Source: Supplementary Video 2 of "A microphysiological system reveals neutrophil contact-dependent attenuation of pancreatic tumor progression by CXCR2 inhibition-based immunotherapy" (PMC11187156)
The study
The authors built a human cell-based microfluidic chip to film and measure how neutrophils interact with pancreatic tumor spheroids, and to test what AZD-5069, a small-molecule antagonist of the neutrophil chemokine receptor CXCR2, does to these interactions.

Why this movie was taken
It is the drug-treated member of a pair; the other video shows the DMSO vehicle control. A spheroid of PANC-1 human pancreatic cancer cells (brightfield, grey) shares one type I collagen gel with dHL-60 cells, a human neutrophil-like line (HL-60 differentiated with DMSO), stained with CellTracker Orange CMRA (shown yellow). The dHL-60 cells were treated with 1 µM AZD-5069. The large yellow circle is a fixed region, set from the spheroid size at 0 h plus one dHL-60 cell diameter (13 µm) all round; any dHL-60 cell inside it counts as in contact. Coloured lines are TrackMate tracks of cells within the circle. Single panel, widefield 10X, one frame every 2.5 min for 12 h; clock in h:min. Scale bar 50 µm in the matching figure.

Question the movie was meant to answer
How often, and for how long, do drug-treated dHL-60 cells contact the spheroid?

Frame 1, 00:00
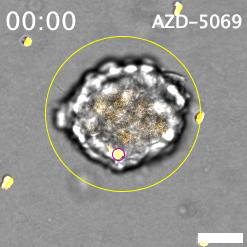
The system pairs a compact spheroid of PANC-1 cancer cells with neutrophil-like dHL-60 cells in one collagen gel. Neutrophils crawl through collagen in an amoeboid way, with actin polymerization pushing the front and myosin II contraction pulling up the rear. Pancreatic tumor cells are known from other work to release CXCL chemokines such as CXCL8. When these bind CXCR2, Gi signaling through PI3K and Rac biases the front toward the source. AZD-5069 blocks that receptor but not the crawling machinery itself, and CXCR1, which also binds CXCL8, may stay available. The experiment therefore asks whether cells lacking CXCR2 input still reach the spheroid, and how long they stay.

At the start the spheroid is a cohesive mass, roughly 140 µm across, with rounded cells bulging at its rim and no obvious invading strands. The dHL-60 cells are sparse: one tracked cell overlies the spheroid's edge, another straddles the contact boundary, and a few lie farther out in the gel. Some are slightly elongated, which may mean they are polarized, but one frame cannot show migration. In widefield, the overlying cell could sit above or below the tumor cells. The diffuse, speckled signal in the core is probably autofluorescence or out-of-focus dye rather than infiltrated cells.

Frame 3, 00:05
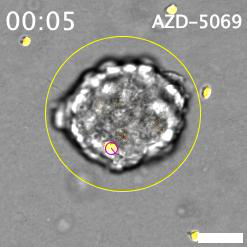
The dHL-60 cells are crawling, so AZD-5069 has left their motility machinery working. The cell that straddled the contact boundary travelled about 30 µm in 5 min, roughly 6 µm/min, skirting the spheroid rather than turning into it, and is now just outside the contact zone. A cell this close that passes by is what weakened chemokine guidance could produce, but a random walk would look the same, and one cell cannot separate them.

The cell overlying the spheroid moved more slowly, about 10 µm. A lobe ahead of it came first and the body then took its place, consistent with actin-driven protrusion followed by rear contraction. It remains in contact by the assay's definition. Farther out, one cell barely moved while another left the field, so motility varies widely.

The spheroid keeps its shape. Its core signal fades steadily while the dHL-60 cells stay bright, which fits bleaching of weak background and further argues against infiltrated cells.

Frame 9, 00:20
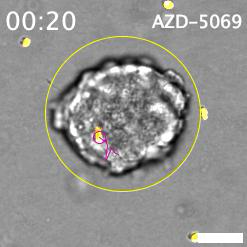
The dHL-60 cells are moving in short runs with frequent turns, so AZD-5069 leaves them motile but they show little persistent direction. The cell overlying the spheroid ran about 15 µm out to its rim by 00:07, reversed just as far, nearly stalled from 00:12 to 00:17, then moved inward again. It covered roughly 50 µm for a net 18 µm, never leaving contact. A small lobe toward the interior appeared at 00:12 and was gone by 00:15; another extends now, suggesting repeated actin-driven protrusion before the cell commits. Tumor-cell adhesion, confinement or residual cues such as CXCR1 could hold it here, but its depth is unknown.

The cell outside the contact zone was not simply passing by, as I suggested earlier: it moved away until 00:10, turned back and now abuts the boundary, still untracked and separated from the tumor cells by a gap. Its return fits either a random turn or remaining attraction. The spheroid stays compact.

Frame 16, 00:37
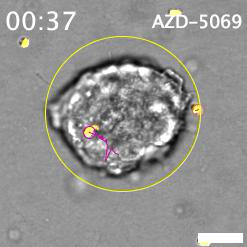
A second dHL-60 cell has now entered contact, so CXCR2 blockade has not prevented access to the tumor's edge. The cell abutting the boundary shuffled along it from 00:22, stretched thin at 00:30, then drew inward and has stayed just inside since 00:32. It moved only about 8 µm net in 17 min. This hesitant entry fits either weak remaining attraction or chance, and contact here means proximity: firm adhesion to tumor cells is not shown.

The overlying cell withdrew the lobe it had at 00:20 by 00:22, idled within a few micrometres until 00:30, then advanced about 12 µm net toward the nearby rim. Retracting that protrusion without following it suggests its front is unstable. The new lobe faces away from the latest movement, so it could be a trailing rear or a competing front. Adhesion or confinement could explain its slow movement.

In the gel, one cell still barely moves. Tumor cells reshape the spheroid's rim slightly, but the mass stays cohesive.

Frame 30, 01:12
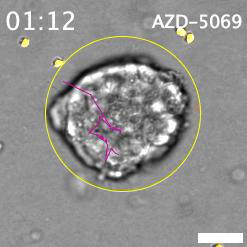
Both contacts have ended, so the dHL-60 cells under CXCR2 blockade can let go of the spheroid and no labelled cell now lies in the contact zone. The overlying cell kept turning until 00:50 and stalled until 00:55. From 01:00 it ran almost straight across the spheroid and out by 01:07, about 90 µm at roughly 12 µm/min. This corrects my emphasis on poor persistence: the cell can hold one stable front, probably with active rear contraction. Its speed argues against firm adhesion or tight confinement among tumor cells, and suggests a path over or under the spheroid. Its stay lasted at least an hour, having begun before filming.

The second cell's contact was brief. By 00:42 it had slid about 40 µm along the boundary and straddled it; it later left, returned to the edge by 01:07 and left again. The first cell also lingers at the boundary after exiting. Such returns fit chance or residual attraction, perhaps through CXCR1. Rim tumor cells reshape, but the spheroid remains cohesive.

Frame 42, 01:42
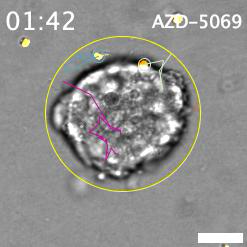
CXCR2 blockade is still not excluding dHL-60 cells: contact resumes, with two now in the zone. The cell lingering at the boundary, probably the former overlying one, re-entered by 01:22 and has since shuttled along the gel beside the rim, in legs of roughly 10-30 µm per 5 min, with repeated reversals. Its re-entry starts a new track, so contact counts are not counts of different cells.

Two cells farther out met at 01:22 and separated. By 01:27 one had entered, then ran about 42 µm in 5 min until it overlay the spheroid. By 01:37 it had turned back, and it now sits at the rim after veering along it. So it can approach fast and straight but does not settle, as expected if its front keeps reorienting without a strong CXCR2 cue. Chance, or residual signaling through CXCR1, would fit equally well.

Round dark structures became clearer in the spheroid's core; being unlabelled, they are probably vacuoles or rounded tumor cells, though a focus shift could contribute.

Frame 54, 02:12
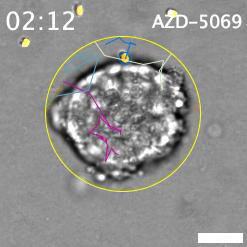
The dHL-60 cells keep switching between fast runs and turns, so under CXCR2 blockade contact remains repeated and short-lived. Both cells in the zone reached its boundary by 01:47: one left the rim after about 60 µm, while the other's track cut across the spheroid's edge for about 75 µm. That implies 12-15 µm/min, if the tracker linked them correctly across such long steps. At this speed, neither was firmly held by tumor cells.

Both visited the gel between 01:50 and 01:57, but neither simply dispersed. One was back at the boundary at 01:55 and inside the contact zone at 01:57 and 02:00, up to about 10-15 µm past its edge, before leaving by 02:02 and skirting away: a repeat contact of only about 5 min. The other re-entered by about 02:00, ran along the gel inside the boundary, then turned inward and now abuts the rim. Turning back could reflect residual cues, perhaps through CXCR1, or random turning close to a large target. A third cell has barely moved.

The round core structures have blurred, so a focus change or tumor-cell rearrangement is possible. The spheroid remains cohesive, with slightly more irregular rims.

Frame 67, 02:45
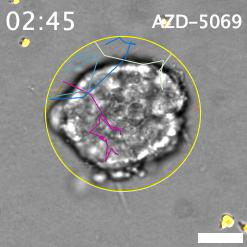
The cell abutting the rim did not settle. It crossed the spheroid's edge, reached the contact boundary by 02:17 and was outside by 02:20. Its track covers about 100 µm in 5 min, very fast for neutrophil-like cells, so a linking error is possible. If real, it implies a stable actin-driven front and little grip by tumor cells. Outside, the cell slowed, turned briefly back around 02:35, then reversed and left view. No new track follows, so contact lapses for nearly half an hour.

Another cell came within about 45 µm of the boundary by 02:40, then turned away. Reversal this close fits weak guidance under CXCR2 blockade, but random turning would look the same.

A thin straight line emerges beyond the spheroid's lower rim from about 02:30, reaching some 25 µm past the contact boundary by 02:45. It could be a tumor-cell protrusion or collagen aligned by traction; focus could contribute. Rim cells deepen one cleft, and a rounded core structure is clear again, probably a tumor cell or vacuole.

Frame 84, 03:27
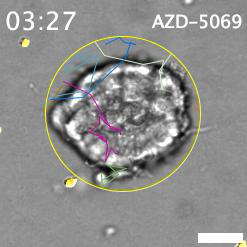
Contact resumes after a lapse of nearly 50 min. A dHL-60 cell lies against the spheroid's lower rim at 03:05, although at 03:02 no labelled cell was visible anywhere nearby. Crawling in from beyond the field within the plane would need over 30 µm/min, so it most likely rose from another depth of the gel. It then shuttled over about 30 µm between the tumor cells and a round, unlabelled body beside them, straddled the boundary at 03:22 and was just outside from 03:25. Under CXCR2 blockade, repeated reversals still keep a cell local for about 15-20 min without firm hold. The body may be a shed or dying tumor cell. Cues from it that bypass CXCR2 could contribute, but so could chance.

The line below the spheroid shortened from 02:52 and was gone by about 03:15, while another appeared at the right rim by 03:20. Such turnover favors retractable tumor-cell protrusions over the aligned collagen I proposed, though focus could contribute. Nearby rim cells have filled the cleft, showing active rearrangement within a cohesive mass. The distant stationary dHL-60 cell still has not moved.

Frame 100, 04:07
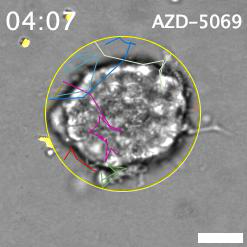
A dHL-60 cell makes two more brief contacts with the spheroid under CXCR2 blockade, again without being held. The labelled cell outside the boundary at 03:27, if it is the same one, skirted below the zone by 03:35, turned back and dipped just inside at 03:40. It was about 15 µm outside again at 03:42 and 03:45, then re-entered by 03:47. It moved past the round unlabelled body and followed the tumor rim for roughly 38 µm between 03:47 and 03:55 (about 5 µm/min), leaving by 04:00. The rim probably steers it physically, though CXCR2-independent cues could add to this. It is now stretched just outside the boundary with one end touching it, perhaps extending a new front, so another entry is possible.

Meanwhile the spheroid extends its right-hand process throughout, from about 12 µm past the boundary at 03:27 to 27 µm at 03:45 and 40 µm or more by 04:00, thickening and bending. This progressive growth strengthens the case for a tumor-cell protrusion, probably gripping and probing collagen. Fine extensions also appear at the lower rim, yet the mass remains cohesive. The stationary dHL-60 cell still has not moved, so not every labelled cell is migrating.

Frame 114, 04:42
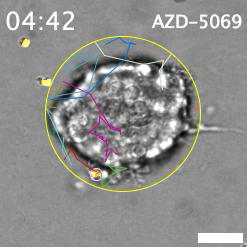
At least two dHL-60 cells keep probing the spheroid's flank without settling, so CXCR2-blocked cells still make repeated short contacts. The stretched cell did enter, by 04:12, and at 04:15 and 04:17 a second labelled cell lay inside the boundary about 25-30 µm from it. By 04:20 only one was distinct, straddling the boundary; by 04:22 a cell was back inside and then moved along the gel beside the rim. Meanwhile a cell from farther out reached the boundary at 04:22, skirted it, crossed just inside at 04:30-04:32, backed off about 20 µm and returned to the edge by 04:42. The track made around 04:30 jumps from the first cell to this one, probably an identity swap, so its apparent 60-70 µm run should not be read as speed.

A dim cell farther along the rim at 04:30 is probably the first one, slightly out of focus. A labelled cell now abuts the round unlabelled body, where dHL-60 cells have lingered before. This fits local CXCR2-independent cues or simple physical guidance by the rim.

The spheroid's process straightens and thins, reaching almost 50 µm past the boundary, as expected if its tip grips collagen and pulls. At the opposite rim, a bulging tumor cell flattens against the mass.

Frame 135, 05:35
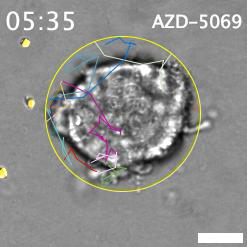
The paired dHL-60 contacts end here, so CXCR2-blocked cells still reach the tumor but do not settle. The cell at the upper boundary entered and overlay the rim by 04:50, had slid out to straddle the boundary by 04:52, lay just outside at 04:55-04:57, then came back in from 05:00 to 05:05. Meanwhile the cell beside the round body left it, moving about 30 µm to overlie the spheroid's lower edge, so any attraction to that body was brief. It shuttled there, had reversed by 05:00, and was outside by 05:10, then moved farther off.

The first cell was also out by 05:07, yet it touched the boundary at 05:15-05:17 and again at 05:27 before backing off about 12 µm. This probing fits weak residual cues or random turning.

The spheroid's long process shortened in steps, from nearly 50 µm past the boundary around 04:40 to about 26 µm by 05:00 and about 15 µm by 05:17, thickening and bending. It now reaches only about 12 µm past the boundary. Probably its tip lost grip on collagen and actomyosin pulled it back, strengthening the tumor-cell protrusion reading. Small rounded bulges at the lower rim may be blebs, but the mass stays cohesive.

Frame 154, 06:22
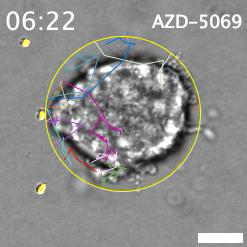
The spheroid's flank receives another dHL-60 contact that ends in release, so CXCR2-blocked cells keep sampling the tumor without staying. The nearest cell first backed away about 25 µm by 05:42. A cell at the boundary by 05:50 is probably the same one returned, having covered nearly 50 µm. It hovered at the rim from 05:52 to 06:02, slipped out to the boundary at 06:05 and came back over the rim by 06:07. It then ran some 20-25 µm over the spheroid and turned back; by 06:12 it was in the gel inside the boundary, it left by 06:17, and it is now just outside and touching the edge. This shuttling and sharp reversal suggest a front that is repeatedly lost rather than firm adhesion, though its depth remains unknown.

A second dHL-60 cell came within roughly 27 µm of the boundary by 06:07, then backed off, as weak guidance or chance would both allow. The distant stationary cell remains in place.

The spheroid's process shortens further, to under 10 µm past the boundary at 05:50, then regrows to about 16 µm by 06:02 as a thin stalk with a swollen tip that swings slightly, perhaps with little tension on collagen. Rounded outlines in the core blur into granules, so tumor-cell rearrangement or focus drift is possible.

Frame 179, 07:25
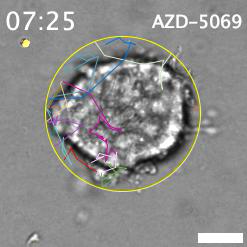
Contact almost lapses for this hour, with one exception: under CXCR2 blockade a dHL-60 cell touches the zone for only a moment around 06:50. The cell released earlier stayed at the boundary until 06:27, then backed roughly 35 µm into the gel by 06:32. One labelled cell then headed toward the flank, covering about 30 µm by 06:42, and pressed on: stretched against the boundary at 06:45, it straddled it by 06:47 and rounded up with its center just inside at 06:50. By 06:52 it was out again, about 18 µm away at 06:55, and by 07:05 it had left view or the focal plane. So a cell can still make a directed approach of over 70 µm yet turn back at the edge; weak guidance fits, though chance allows it.

An elongated, unlabelled cell crosses the lower gel at 07:25. It looks like a polarized crawler, so it may be a dHL-60 cell with little dye; if so, label-based counts could miss some contacts. The distant stationary cell remains in place.

The spheroid's swinging process straightens into a thin line with finer ones beside it, and another extends at the upper rim, suggesting renewed tumor-cell traction on collagen. Bulges along the lower rim enlarge, yet the mass stays cohesive.

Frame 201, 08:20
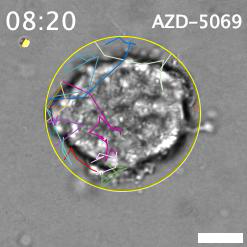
Contact with the spheroid stays absent, stretching the lapse to about an hour and a half: under CXCR2 blockade, no labelled dHL-60 cell is seen near the boundary and no new track appears. Weak recruitment would produce this, but so would local depletion, dye loss or movement out of focus. The elongated unlabelled cell is gone by 07:35, supporting active migration, and faint round bodies drift through the lower gel later, possibly out-of-focus cells. The distant labelled cell has still not moved in over eight hours, so it is probably nonmotile or dead and says little about the drug.

The tumor cells remain active. The right-hand process lengthens to nearly 30 µm past the boundary by 07:52, gains a swollen tip by 08:02, then shortens to roughly 15-20 µm by 08:20. This repeats its earlier retraction, probably as collagen grip weakens against actomyosin pull. The upper-right protrusion also largely withdraws. Core outlines give way to broad bands, through tumor-cell rearrangement or focus drift, while the mass stays cohesive.

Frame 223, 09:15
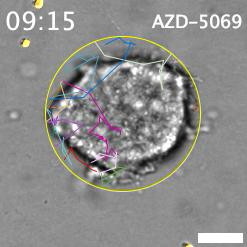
Labelled dHL-60 cells crawl back into the surrounding gel, but none is seen in the contact zone and no new track appears, so the lapse under CXCR2 blockade now approaches two and a half hours. Their bright dye argues against general dye loss and favors local scarcity or weak recruitment as its cause. The clearest cell enters from below by 08:47, heads toward the spheroid for about 45 µm by 09:05, then reverses roughly 50 µm short of the boundary and retreats nearly as far in 10 min. Above the spheroid, one cell comes within about 30 µm at 08:57 but is out of view by 09:15, while another also turns away. A working actomyosin motor without a sustained inward bias would produce this, though random turning remains sufficient. An unlabelled elongated body seen briefly at 08:47 may be another poorly dyed cell.

The tumor process loses its distinct swollen tip and shortens slightly, suggesting further retraction, although focus could contribute. The spheroid stays cohesive.

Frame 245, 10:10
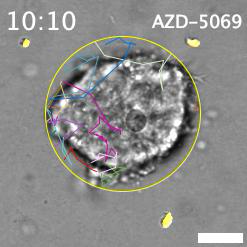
Labelled dHL-60 cells still patrol the gel near the spheroid, yet none is seen entering the contact zone and no new track appears, so the lapse under CXCR2 blockade now exceeds three hours. One cell came within about 25 µm of the boundary by 09:25, then stretched and retreated until 09:42. A cell, probably the same one returned, was within about 17 µm at 09:52 and turned back again; it now lies roughly 25 µm away. Local scarcity therefore cannot be the whole explanation: cells with a working motor get close but do not commit. Weak guidance fits, as does random turning. Below, another labelled cell has moved inward since 10:00.

Within the spheroid, a sharply outlined round body about 23 µm wide emerges by 09:52 and persists. It could be a tumor cell rounding up, perhaps for division, though no chromosome plate is visible, or a vacuole; focus drift could have revealed it. The right-hand process has become indistinct, probably retracted, while fine protrusions fan out at the upper-right rim, suggesting tumor cells are probing collagen elsewhere.

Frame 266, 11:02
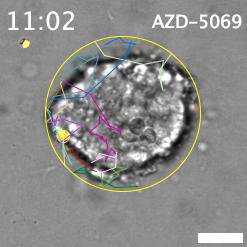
A lapse of about three and a half hours ends: under CXCR2 blockade a dHL-60 cell can still make a committed approach. The cell below reached the boundary by 10:20, covering about 38 µm, then ran inside it along the tumor rim for roughly 70 µm in 7.5 min (about 9 µm/min). It slowed and shuttled there, sliding out to straddle the boundary at 10:37-10:40 and back inside until 10:47, but by 10:55 was some 35 µm outside. A cell re-entering by 11:02, probably the same one, now overlies the left rim. This return after release fits residual cues, perhaps through CXCR1, or chance. Another cell near the upper right came and went without entering.

Inside the spheroid, a tumor cell probably divided. The smooth round body elongated by 10:45 and became two adjacent bodies by 10:50, each about 17 µm wide, close to the size expected from halving a 23 µm sphere. This favors mitotic rounding and actomyosin-driven cytokinesis over the vacuole I offered, though no chromosomes are resolved and fragmentation remains possible. The fine protrusions at the upper-right rim have largely withdrawn.

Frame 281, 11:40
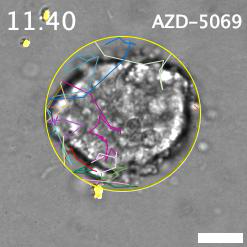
A CXCR2-blocked dHL-60 cell keeps returning to the tumor's lower edge without settling. The cell overlying the left rim at 11:02 did not hold there: by 11:10 what is probably the same cell lay outside, having covered about 60 µm, and was stretched into a sharp bend, as if two fronts were competing. It then flickered in and out of contact: just inside the boundary at 11:12-11:17, straddling it at 11:20, inside at 11:22, about 12 µm outside and stretched at 11:25, and inside again from 11:27. From there it ran about 50 µm back along the edge, turned again and now sits just outside. Its actomyosin motor clearly works, while the reversals fit poorly sustained guidance; residual cues or random turning would also explain the repeated returns. Another labelled cell has approached since 11:27, from about 90 to 50 µm from the boundary.

Inside the spheroid, the two probable daughter cells moved apart, their centers going from about 15 µm at 11:10 to over 20 µm now. They remain a pair without breaking up further, which strengthens division over fragmentation. One has become granular and less distinct, perhaps flattening back among its neighbours, though focus could contribute.

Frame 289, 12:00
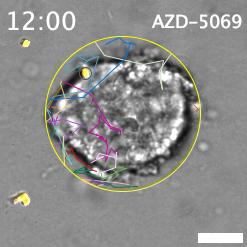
Two CXCR2-blocked dHL-60 cells repeat the pattern of quick entry and release, and the movie ends with one over the tumor. The lower cell re-entered by 11:42, ran about 20 µm along the edge by 11:47 and straddled the boundary at 11:50. It then left at roughly 15 µm/min and is now about 60 µm outside, stretched and bent. The approaching upper cell was inside by 11:47, retreated almost 40 µm beyond the boundary by 11:52, then returned. Its final 36 µm run in 2.5 min carried it over the upper rim, where it appears rounded; its depth and length of stay are unknown.

Both cells switch between stable fronts and sharp reversals, so the drug spares actomyosin crawling and reorientation. Residual cues or chance could explain the returns; whether blockade shortens or reduces contact needs the DMSO movie.

One probable daughter cell blends into its neighbours while the other stays distinct, fitting reintegration after division, though focus could contribute. The spheroid ends cohesive, without sustained invasive strands.

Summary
Neutrophil-like dHL-60 cells crawl through collagen by extending an actin-driven front and pulling up the rear. Tumor chemokines acting through CXCR2 would normally be expected to bias that front inward; PANC-1 cells are known to release CXCL8 and CXCL1 (PMC12108577). With CXCR2 blocked by AZD-5069, the cells still alternated fast, straight runs (about 9-15 µm/min) with stalls and sharp reversals, so the drug spared the motor and turning. One cell overlay the PANC-1 spheroid from 00:00 and left by 01:07. Other cells then entered, moved along or over the tumor's edge and left, repeatedly until 06:15, with one momentary touch at 06:50. For the next three and a half hours none was seen in contact, although some came within about 17-30 µm. Entries resumed by about 10:20, and one cell overlay the upper rim at 12:00.

The spheroid stayed cohesive while extending and retracting a long process (mainly 03:20-05:25), reshaping its rim and probably completing one cell division (round by 09:52, two by 10:50). Residual CXCR1 signaling or random turning could explain the dHL-60 returns.

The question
Drug-treated dHL-60 cells contacted the spheroid roughly 20-25 times if each return counts anew, usually one or two cells at a time, and a labelled cell was in the zone for only about a third of the movie. Most contacts lasted from a single frame to about 25 min; the longest lasted at least 65 min but began before filming. The movie's own legend gives 21 contacts averaging 13.5 min. Contacts clustered before 06:15 and after 10:20. Counts are approximate: re-entries start new tracks, identities probably swapped near 04:30, many contacts only straddle the boundary, and the last is cut off. Contact means proximity, at unknown depth.

In the paired DMSO movie, labelled cells occupy the zone almost throughout (legend: 43 contacts averaging 41.8 min). That direction fits shorter, rarer contact under blockade, but the DMSO zone is about 1.5 times larger and its gel holds roughly three times more labelled cells, so one pair of spheroids cannot establish the drug effect; replicates are needed.

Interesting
First, dHL-60 contacts concentrate on the spheroid's left and lower flanks, with repeated returns there; the right flank is nearly empty. This could reflect local CXCR2-independent cues, physical guidance by the rim, or simply uneven cell supply. The clustering is clear, its cause uncertain. Chemokine imaging, CXCR1/2 blockade and inert beads of similar size would help separate these.

Second, the right-hand tumor process reached nearly 50 µm past the boundary by 04:42, shrank in steps to about 10 µm by 05:50, regrew to nearly 30 µm by 07:52 and shortened again. A tumor-cell protrusion losing its collagen grip is likely; myosin-driven pull is a guess. Labelled actin, collagen reflection imaging and blebbistatin could test this, and cultures without dHL-60 cells or drug would show whether either matters.

Third, a 23 µm round body became two 17 µm bodies by 10:50, and one later blended into its neighbours. Division followed by reintegration is probable, not proven. A histone reporter with confocal imaging would distinguish it from fragmentation.

